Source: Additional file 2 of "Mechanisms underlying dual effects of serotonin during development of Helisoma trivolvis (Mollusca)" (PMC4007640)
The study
The whole development of this snail, up to the juvenile, takes place inside egg capsules grouped in an egg mass, one embryo per egg. The authors incubate egg masses in drugs that act on serotonin receptors and compare the embryos with controls for length, body form, stage and type of locomotion.

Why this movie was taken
It is one of two movies of control embryos (no receptor drug) at developmental stage 26, the middle metamorphic stage, a reference for movies of drug-treated embryos. Stage 26 embryos are about 0.62-0.66 mm long. At this stage the paper describes a shell, foot, head tentacles, lung lobe and surface cilia. The view is greyscale transmitted light with no fluorescent marker; a single panel shows one brightly lit capsule in the centre and parts of neighbouring capsules around it. No clock or scale bar is printed, and the frame interval is not given. Many frames are repeats (about 366 distinct of 1098).

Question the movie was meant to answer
How does a control embryo at this stage move, if at all, inside its egg capsule?

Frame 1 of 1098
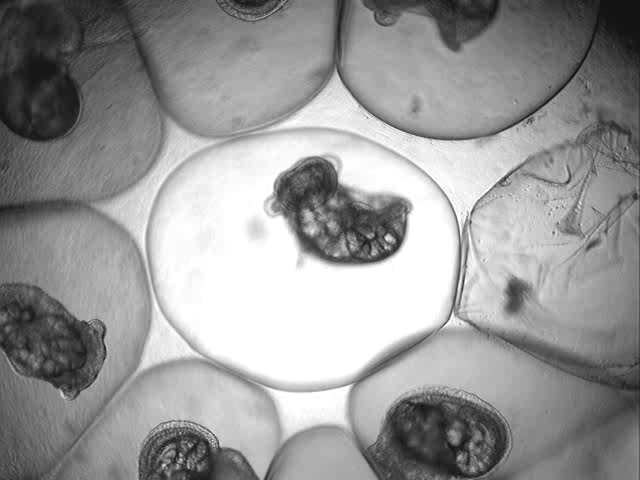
This is a group of snail embryos in one egg mass, each alone in a fluid-filled capsule that will be its whole world until it hatches as a juvenile. The central embryo is in mid-metamorphosis: its body bends between a dense, rounded lobe with thin translucent flaps, probably part of the head-foot with its tentacles, and a bulky visceral region packed with large clear compartments. Those are probably digestive-gland cells swollen with swallowed capsule albumen, the embryo's food, lying beneath the young shell.

In earlier *Helisoma* embryos, bands of cilia rotate the body, stirring the fluid and so helping oxygen reach the tissues; serotonin from a pair of early sensory-motor neurons speeds their beat. As the foot and its muscles mature, such animals shift from ciliary swimming toward gliding and crawling on the capsule wall. This control shows which of these a stage 26 embryo uses when its serotonin receptors are left alone.

Here the embryo occupies only a small part of its capsule and appears suspended in the fluid, clear of the wall's visible outline, though contact above or below cannot be excluded. Its cilia are not resolved, and one frame cannot tell whether it is swimming, drifting or resting. Neighbouring embryos lie at varied orientations, consistent with freedom to turn.

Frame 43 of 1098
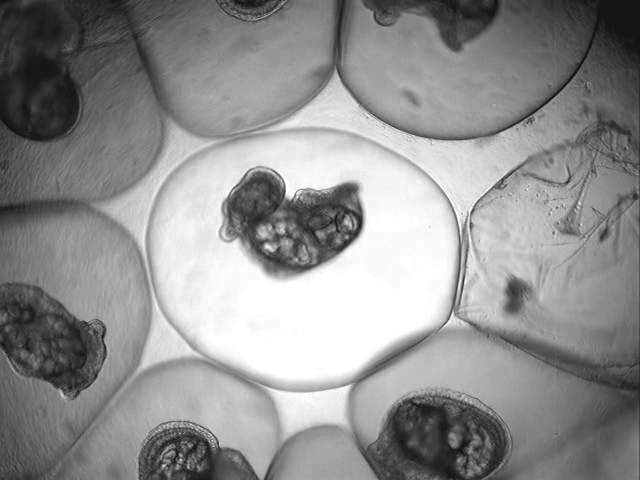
The control embryo is swimming or gliding slowly through its capsule rather than resting. It travels about a third of its body length, with the dense lobe and thin flaps leading, at a nearly even pace. It also turns slightly and rolls on its long axis, opening a cleft between the lobe, probably the foot, and a granular flap that may be mantle edge.

Smooth travel with no cycle of shortening and stretching fits propulsion by surface cilia better than muscular waves. Most of the apparent change in shape can come from the roll, though a small flexing of the foot is possible. The embryo stays clear of the side wall's outline, but it may be gliding over the capsule's floor or roof, which this view cannot separate from free swimming.

The visible neighbours barely move, so locomotion differs between embryos in this mass. In one neighbouring capsule a speck shifts beside a still embryo, perhaps carried by ciliary currents.

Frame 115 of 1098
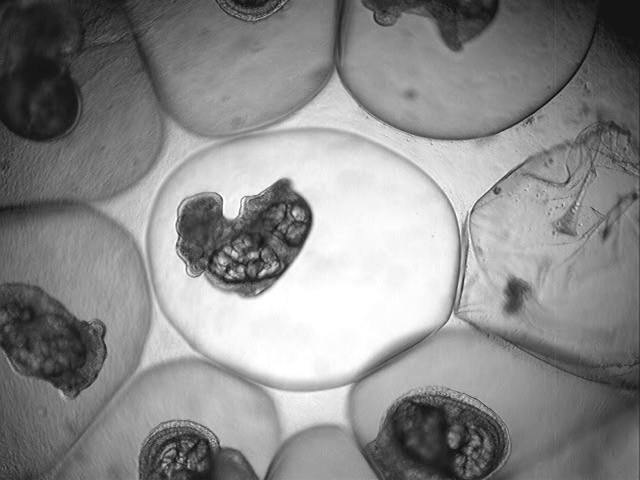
The control embryo keeps swimming on the same course, foot-head lobe first, covering about another third of its length while turning the lobe toward the visceral side. It also keeps rolling: the rounded lobe that overlapped the viscera now lies beside them as a broader, scalloped sheet, and the cleft to the granular flap widens into a deep notch. The roll slows around mid-interval; the lobe's squarer corner after that may be slight muscular flexing.

An animal gliding on its sole should keep that sole against the wall, so travel combined with roll favours free ciliary swimming, though contact with floor or roof remains possible. In viscous capsule fluid so small a body coasts very little, so something, most likely beating cilia, must keep driving it.

Progress slows near the end as the lobe approaches the side wall, still without touching its outline. Wall drag, turning or slower ciliary beating could each explain this. The neighbours stay almost still.

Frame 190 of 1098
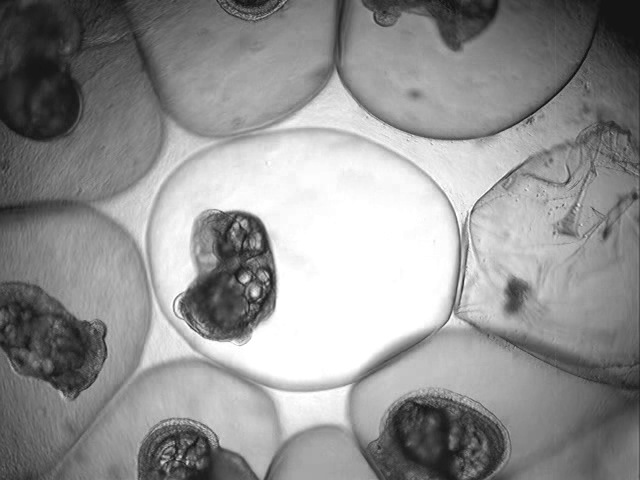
The control embryo does not stop at the capsule wall; it turns and swims on beside it. It covers a little under a third of its length while its long axis swings through some 60 degrees, so the slowing seen earlier was probably part of this turn rather than a halt in ciliary beating. Uneven propulsion by cilia on its lopsided body, drag from the nearby wall, or both could steer it.

The embryo also rolls, faster in the second half: the head-foot lobe swings over the digestive compartments, the notch narrows, and a translucent sheet, perhaps mantle edge or lung lobe, comes into view. Small clear flaps now flank the lobe, possibly the paired tentacles. The lobe's edge comes very near the wall, but the continued roll still argues against gliding on the sole.

In one neighbouring capsule, a particle tumbles near an almost still embryo, suggesting that cilia may stir fluid even without locomotion.

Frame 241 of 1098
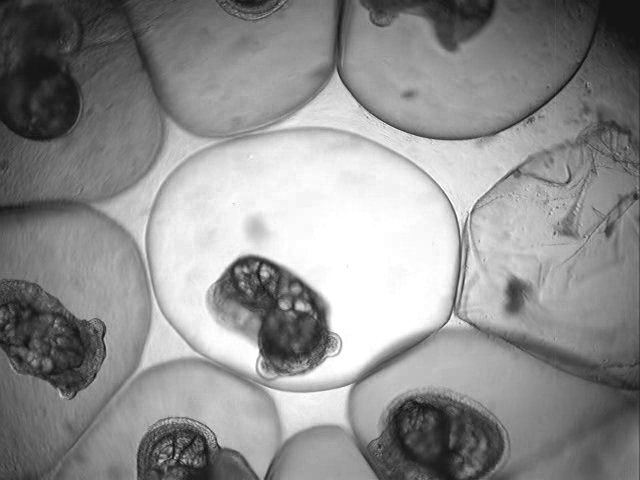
The control embryo accelerates head first along the curve of its capsule wall, so passing through the turn costs it no lasting drive. It covers roughly two fifths of its length, with its pace nearly doubling by the end, while its long axis swings another 50 degrees or so in the same direction. A stronger ciliary beat or relief from drag after the turn could each explain the gain. Early on, a little more roll brings two rounded, clear flaps into view on either side of the leading lobe. This pairing strengthens their reading as tentacles and makes the lobe the head-foot.

The roll then nearly stops while travel continues. That weakens the earlier argument against gliding: the embryo may now hold its sole against the capsule floor or roof, driven by foot cilia, although free ciliary swimming would look similar. The visceral mass simply follows, with no obvious muscular wave. The lobe's rounder outline could come from the early roll or slight contraction.

A blurred particle uncovered behind the embryo stays put, so it is either stuck to the capsule or in nearly still fluid. The neighbours only shift or roll slightly in place.

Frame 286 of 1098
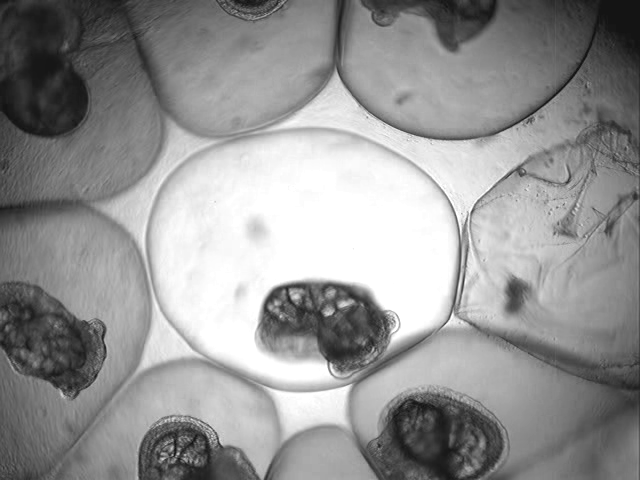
The control embryo keeps cruising head first along the capsule wall, advancing over a third of its length while its axis turns another 35 degrees or so in the same sense. Its two tentacles keep nearly the same spacing and its digestive compartments nearly the same layout, so it barely rolls. This steady posture fits gliding on the foot's cilia against the capsule floor or roof, though stable ciliary swimming remains possible. The body shows no crawling wave; slight narrowing of a compartment beside the head-foot could be a small tilt or contraction.

Travel slows through most of the interval, to a little over half its peak, while the head closes on the next stretch of wall and the tentacle on that side comes right up to the wall's visible outline. Extra drag or turning probably explains this, although slower ciliary beating would look the same.

A second blurred particle, uncovered behind the embryo, drifts slowly into its wake while the first stays put, suggesting local flow from ciliary currents or simply displaced fluid. One neighbour shifts slightly, and a particle beside another still turns.

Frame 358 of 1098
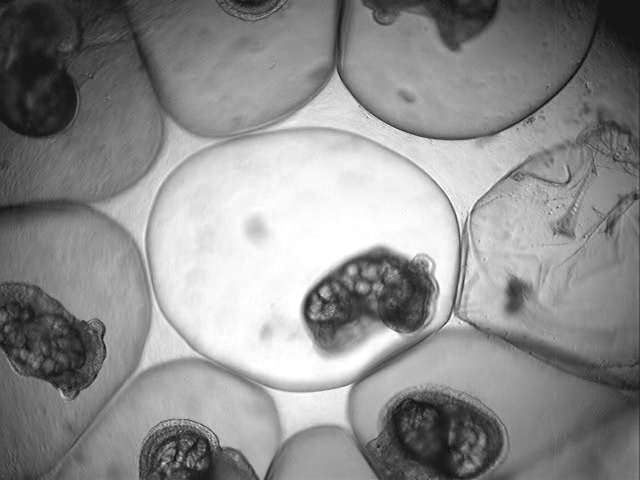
The control embryo brushes along the capsule wall, then rolls as its head swings away, so the steady, gliding-like posture did not last. It advances over a third of its length while its axis swings another 30 degrees or so in the same sense. For the first two thirds it mostly translates, both tentacles in view, and the wall-side tentacle and head margin come to overlap the wall's visible outline, which suggests contact although the sloping wall could lie at another depth. Then that tentacle disappears behind the head-foot, the lobe's margin smooths, and more digestive compartments are exposed.

Contact or drag on one flank could itself tip the embryo into this roll. Rolling and turning together weaken the case for a sole held against floor or roof, and favour swimming by surface cilia. Bending or partial contraction of the head-foot could also hide the tentacle; no crawling wave appears.

The second particle keeps drifting into the water the embryo left, then slows, while the first stays put, consistent with local flow. Neighbours shift or roll only slightly, though the particle beside one still turns.

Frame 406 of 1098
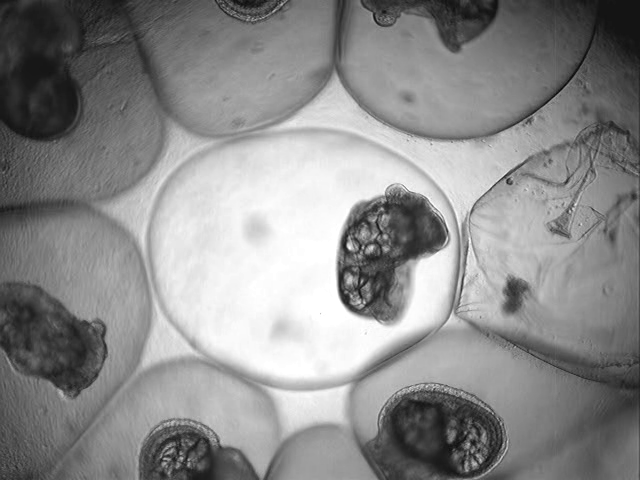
The control embryo keeps circling inside its capsule, so propulsion persists through yet another bend of the wall. It advances about two fifths of its length, head-foot first, while its axis swings another 35 to 40 degrees at a nearly even rate. By these estimates it has turned about half a circle since meeting the wall, always in the same sense. A lopsided ciliary drive could produce that bias, but so could simply following the curved wall.

The head-foot lobe, which overlapped the viscera, comes to lie beside them with a more pointed margin, while one tentacle stays in view and the other remains hidden. This probably reflects more rolling, with some muscular flexing possible; no crawling wave appears. Free ciliary swimming still fits best. The compartments sharpen while a neighbour blurs, so a focus change prevents reading this as the embryo rising or sinking.

The second particle shifts only slightly, and the neighbours stay nearly still.

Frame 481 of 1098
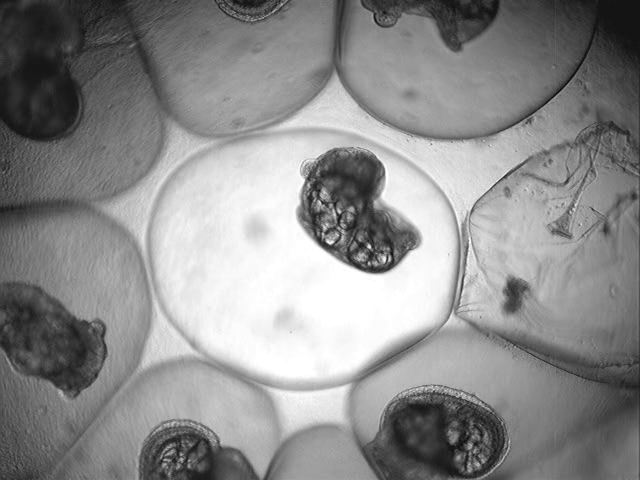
The control embryo keeps swimming head first around its capsule and takes another bend in the same sense, so its drive persists but is not constant. It advances over a third of its length while its axis swings about 60 degrees. Most of the turn, and the quicker travel, fall in the first half; both then slow as the head nears the next stretch of wall. Wall drag could explain this, as could a slower ciliary beat.

A clear flap, probably the hidden tentacle, appears on the far side of the head-foot early on, then disappears as the lobe rounds up and a broad translucent sheet, perhaps mantle or lung lobe, is exposed behind it. The digestive compartments change their layout much less. A small roll combined with flexing or partial contraction of the head-foot therefore fits better than roll alone. Still, no crawling wave runs along the body, so muscle may shape the head while cilia do the propelling.

The second particle creeps only slightly, and the neighbours barely move.

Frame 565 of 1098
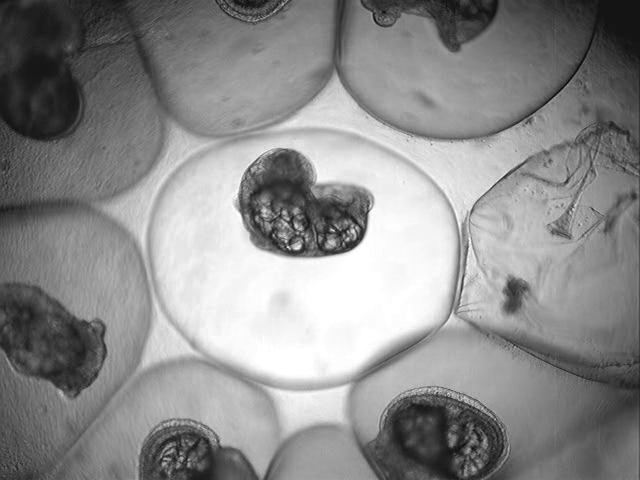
The control embryo speeds up again as it swims head first back toward the part of its capsule it crossed earlier. It covers about two fifths of its length while its axis turns another 30 degrees or so in the same sense. It travels slowly for the first two thirds, then speeds up and does much of its turning in the last third, so the earlier slowing was temporary. Relief from wall drag or a faster ciliary beat could both explain the recovery.

The visible tentacle narrows against the body, the mantle-like sheet broadens, and the notch between it and the head-foot sharpens. Modest roll and some bending of the head-foot could together do this; no crawling wave appears.

The embryo, in focus, passes across the first particle, which stays blurred and unmoved until covered. They probably lie at different depths, so if that particle is stuck to floor or roof, the embryo is not gliding on that surface. The second particle drifts slightly toward the embryo, while the neighbours stay in place.

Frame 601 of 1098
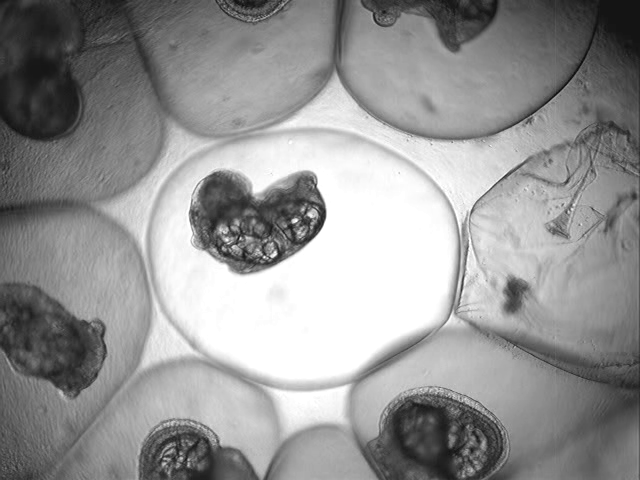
The control embryo builds on the faster pace it had just picked up and then holds it, so its recovery is sustained. It swims about a third of its length in less than half the frames the previous stretch needed, while its axis turns nearly 30 degrees more in the same sense.

It also rolls progressively. The head-foot lobe looks smaller and darker, the notch opens wide, and the mantle-like sheet narrows to a rounded corner. A small clear knob stands out on the leading flank, probably the tentacle that had been pressed against the body, although the similar corner at the rear makes that identity less certain. Slight contraction may contribute, but no repeated shortening or muscular wave accompanies the steady travel, which still favours surface cilia.

The second particle creeps only slightly toward the embryo, suggesting weak flow at its depth. Neighbouring embryos stay in place.

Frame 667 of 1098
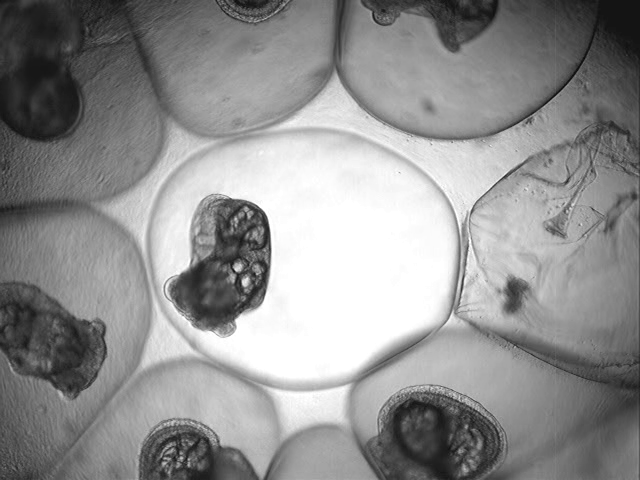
The control embryo slows and makes another turn as it meets the capsule's side wall, again in the same sense. It covers about two fifths of its length, its pace falling to about half, while its axis swings some 65 degrees, mostly in the second half. By these estimates it has turned nearly a full circle since first meeting the wall, as expected if lopsided ciliary thrust, wall drag or both keep steering it.

At first its posture holds. It then rolls: the head-foot swings across the digestive compartments, the notch closes and a translucent sheet, perhaps mantle or lung lobe, spreads behind. The small leading knob can be followed until it stands opposite a second clear flap, which supports its reading as a tentacle; the rear corner merges into the sheet instead. Some flexing is possible, but the absence of a crawling wave and the renewed roll still favour ciliary swimming. It is the same roll, at the same stretch of wall, that the embryo made on its first pass, so nearby wall may help trigger it. The neighbours barely move.

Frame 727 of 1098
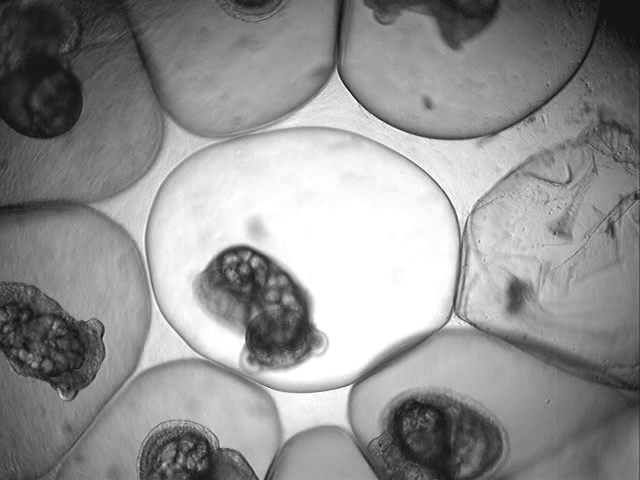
The control embryo regains pace early and keeps circling head first with the same turning bias, now beyond a full circle since it first met the wall. It advances about two fifths of its length while its axis swings roughly 55 degrees, and after the early gain its speed holds level, so its drive, most likely ciliary, persists along the wall.

A small roll brings the paired tentacles out symmetrically on either side of the head. A dark, rounded disc then separates from the head behind them and overlaps the nearest digestive compartments. This is probably the foot seen nearly face-on, so the dark lobe followed so far combined head and foot. In this pose the sole could face the capsule floor or roof, which makes gliding possible again, although the repeated rolls still favour free swimming. Foot flexing may contribute.

A blurred particle, probably the first one, reappears behind the embryo and stays put, as expected if it is stuck or at another depth. Late blurring of the embryo coincides with refocusing of its neighbours, which hardly move, so it does not show a dive.

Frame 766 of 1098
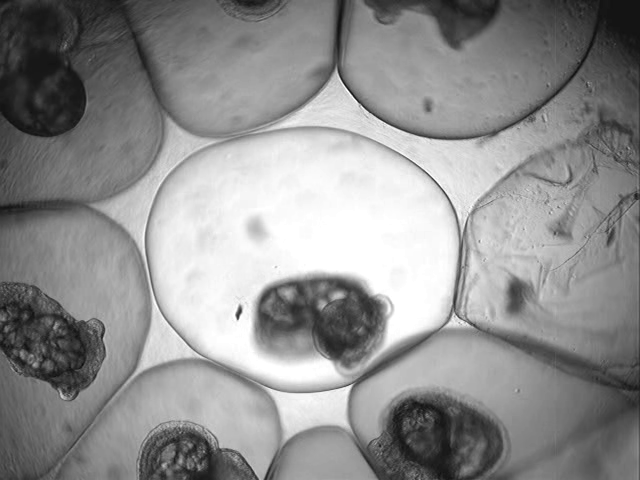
The control embryo speeds up as it swings past the bend beside its capsule wall, so neither drag nor turning is stopping its drive. It travels nearly half its length, in about two thirds of the frames the last stretch took, while its axis turns another 40 degrees or so in the same sense.

Both tentacles stay on either side of the head and the probable foot remains a rounded disc, so posture is steadier than in earlier turns. That suits gliding with the sole against floor or roof, but free ciliary swimming fits too. The embryo still tilts or rolls a little: the digestive compartments blur and the foot's rim sharpens while the neighbours' focus hardly changes. No crawling wave appears.

A dark, sharply focused particle emerges from behind the visceral end and creeps after the embryo far more slowly than it swims. It is probably loose and weakly drawn by the wake or ciliary flow. The neighbours barely move.

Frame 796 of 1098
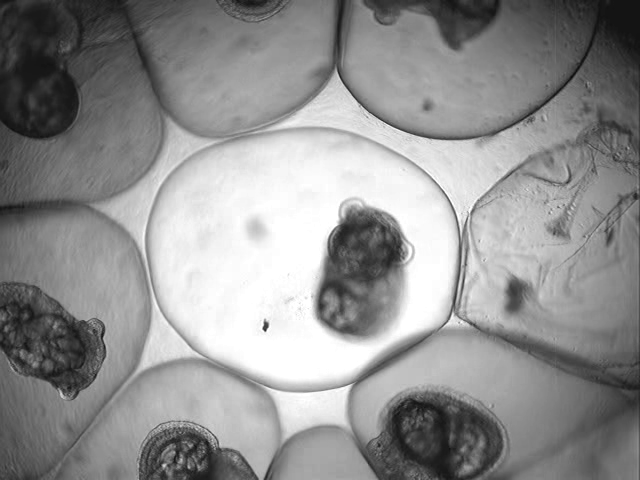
The control embryo makes its sharpest turn so far, swinging about 80 degrees in the usual sense while covering roughly two fifths of its length in fewer frames than the last stretch. The head-foot sweeps away from the capsule wall without touching its visible outline, a turn too tight to be simple following of the wall's curve. Uneven ciliary thrust across the body is therefore a likely cause, with wall drag on one flank perhaps helping.

Both tentacles stay spread beside the head, so there is little roll. The foot overlaps the digestive compartments less clearly and a grey part of the visceral mass broadens, probably through slight tilt or flexing. This pose allows pivoting on the sole against floor or roof as well as free swimming; no crawling wave appears.

The dark particle moves about half as far as the embryo, and not along its path: it heads toward the outward-swinging visceral end and slightly wallward as the head turns away. Finer specks also lie off that end. The fluid there is moving, whether drawn by the swinging body or driven by cilia, rather than simply trailing in a wake. The neighbours hardly move.

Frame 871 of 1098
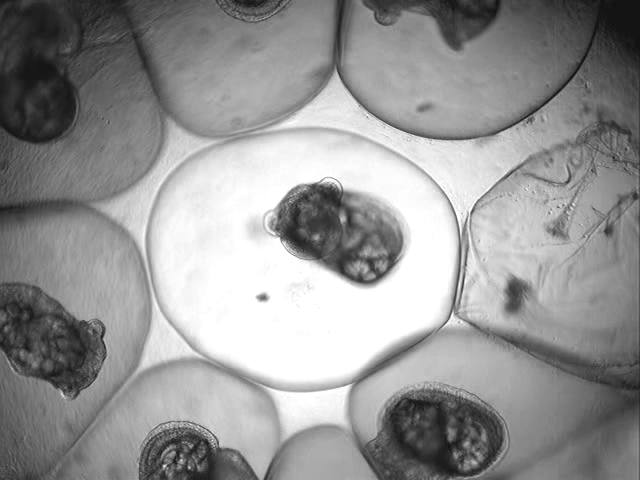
The control embryo slows markedly but keeps turning, pivoting out of its course along the wall toward the middle of the capsule. It advances only about a third of its length while its axis swings nearly 80 degrees in the usual sense, in more than twice the frames of the last stretch. The head sweeps inward as the visceral end swings outward. Because it slows well clear of the side wall, drag there is an unlikely cause; weaker or less balanced ciliary thrust fits better, although contact with floor or roof, or uneven frame repeats, could contribute.

Both tentacles stay spread while the foot's rounded rim sharpens. More digestive compartments come into view, and a bright gap opens early between foot and viscera and lasts for most of the interval, fading toward the end, probably through slight tilting and foot flexing. No crawling wave appears.

The dark particle tumbles and now moves roughly alongside the embryo's course, a little over half as far, so wake or ciliary flow persists. The blurred particle ahead stays put. One neighbour rolls slightly, and another's particle tumbles in place.

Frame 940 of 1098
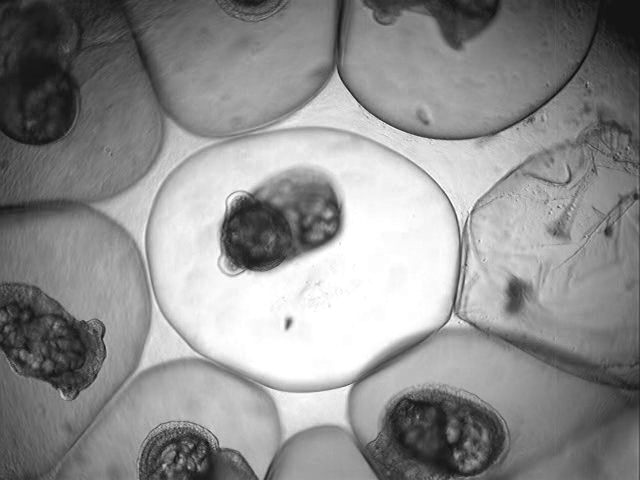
The control embryo recovers from its pivot and swims head first along another arc in the usual sense. It advances about two fifths of its length, a little quicker than before, while its axis swings another 50 degrees or so at a fairly even rate. This happens clear of the side wall, so sustained asymmetric ciliary thrust fits better than steering by that wall.

The tentacles stay spread, so roll is small, but the foot sharpens into a dark disc covering more of the head while the viscera blur. The body's overall length hardly changes, so a small pitch toward or away from the viewer, with some change in the foot's shape, explains this better than contraction of the whole body; no crawling wave appears.

The dark particle now travels backward relative to the embryo, turning as it goes. Simple towing in the wake, suggested earlier, no longer suffices: a capsule-wide swirl in the embryo's circling direction, or rearward ciliary flow, fits better. Such stirring could help renew oxygen at the body surface. Neighbours shift only slightly, and one's particle still tumbles.

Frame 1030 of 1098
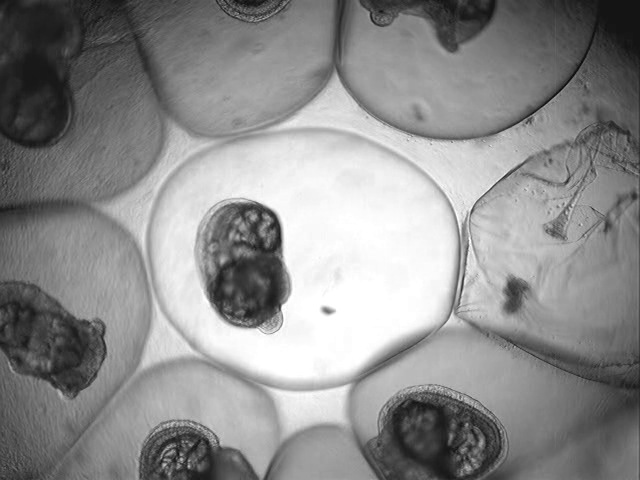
The control embryo swims through another bend in its usual sense, but its drive weakens as it goes. It advances about two fifths of its length while its axis swings a little over 70 degrees, travelling fastest early and then slowing, although its flank never reaches the side wall. A falling ciliary beat fits, though drag from that wall or unseen contact above or below could add.

The embryo also rolls. The tentacle nearer the wall slips behind the head while the other stays out in front, and a translucent rim, probably shell or mantle edge, shows along the wall-side flank of the viscera. Losing the symmetric, sole-flat pose again argues against steady gliding. Part of the sharpening of the digestive compartments is refocusing, since a neighbour sharpens too.

The dark particle tumbles onward ahead of the embryo, in the circling direction, at about two thirds of its speed. That favours a capsule-wide swirl over rearward ciliary flow alone. The neighbours barely move.

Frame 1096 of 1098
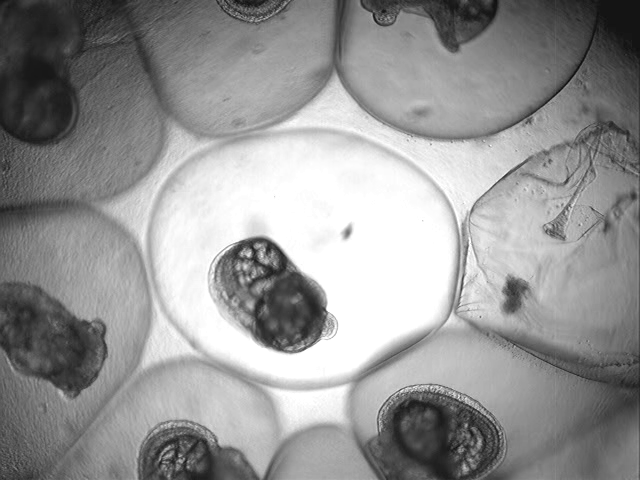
The control embryo keeps swimming head first around its capsule and recovers from its slowing, so the weakening was temporary. It advances about a third of its length while its axis swings another 40 degrees or so, with the head sweeping round fastest at the end. By these estimates it has made about two full turns since first meeting the wall, all in one sense. One tentacle stays out while the compartments and wall-side rim change little, so roll is small; no crawling wave appears.

The dark particle, on the embryo's inner flank, now travels roughly twice as far as the embryo, passing rearward while still curving in the circling direction. Passive towing cannot explain this; actively pumped flow, most likely ciliary, can, and it weakens my earlier idea of a falling beat. The blurred particle uncovered behind stays put, and the neighbours barely move.

Overall, this control travels by smooth, persistent, probably ciliary swimming with a turning bias. Intermittent gliding on floor or roof remains possible.

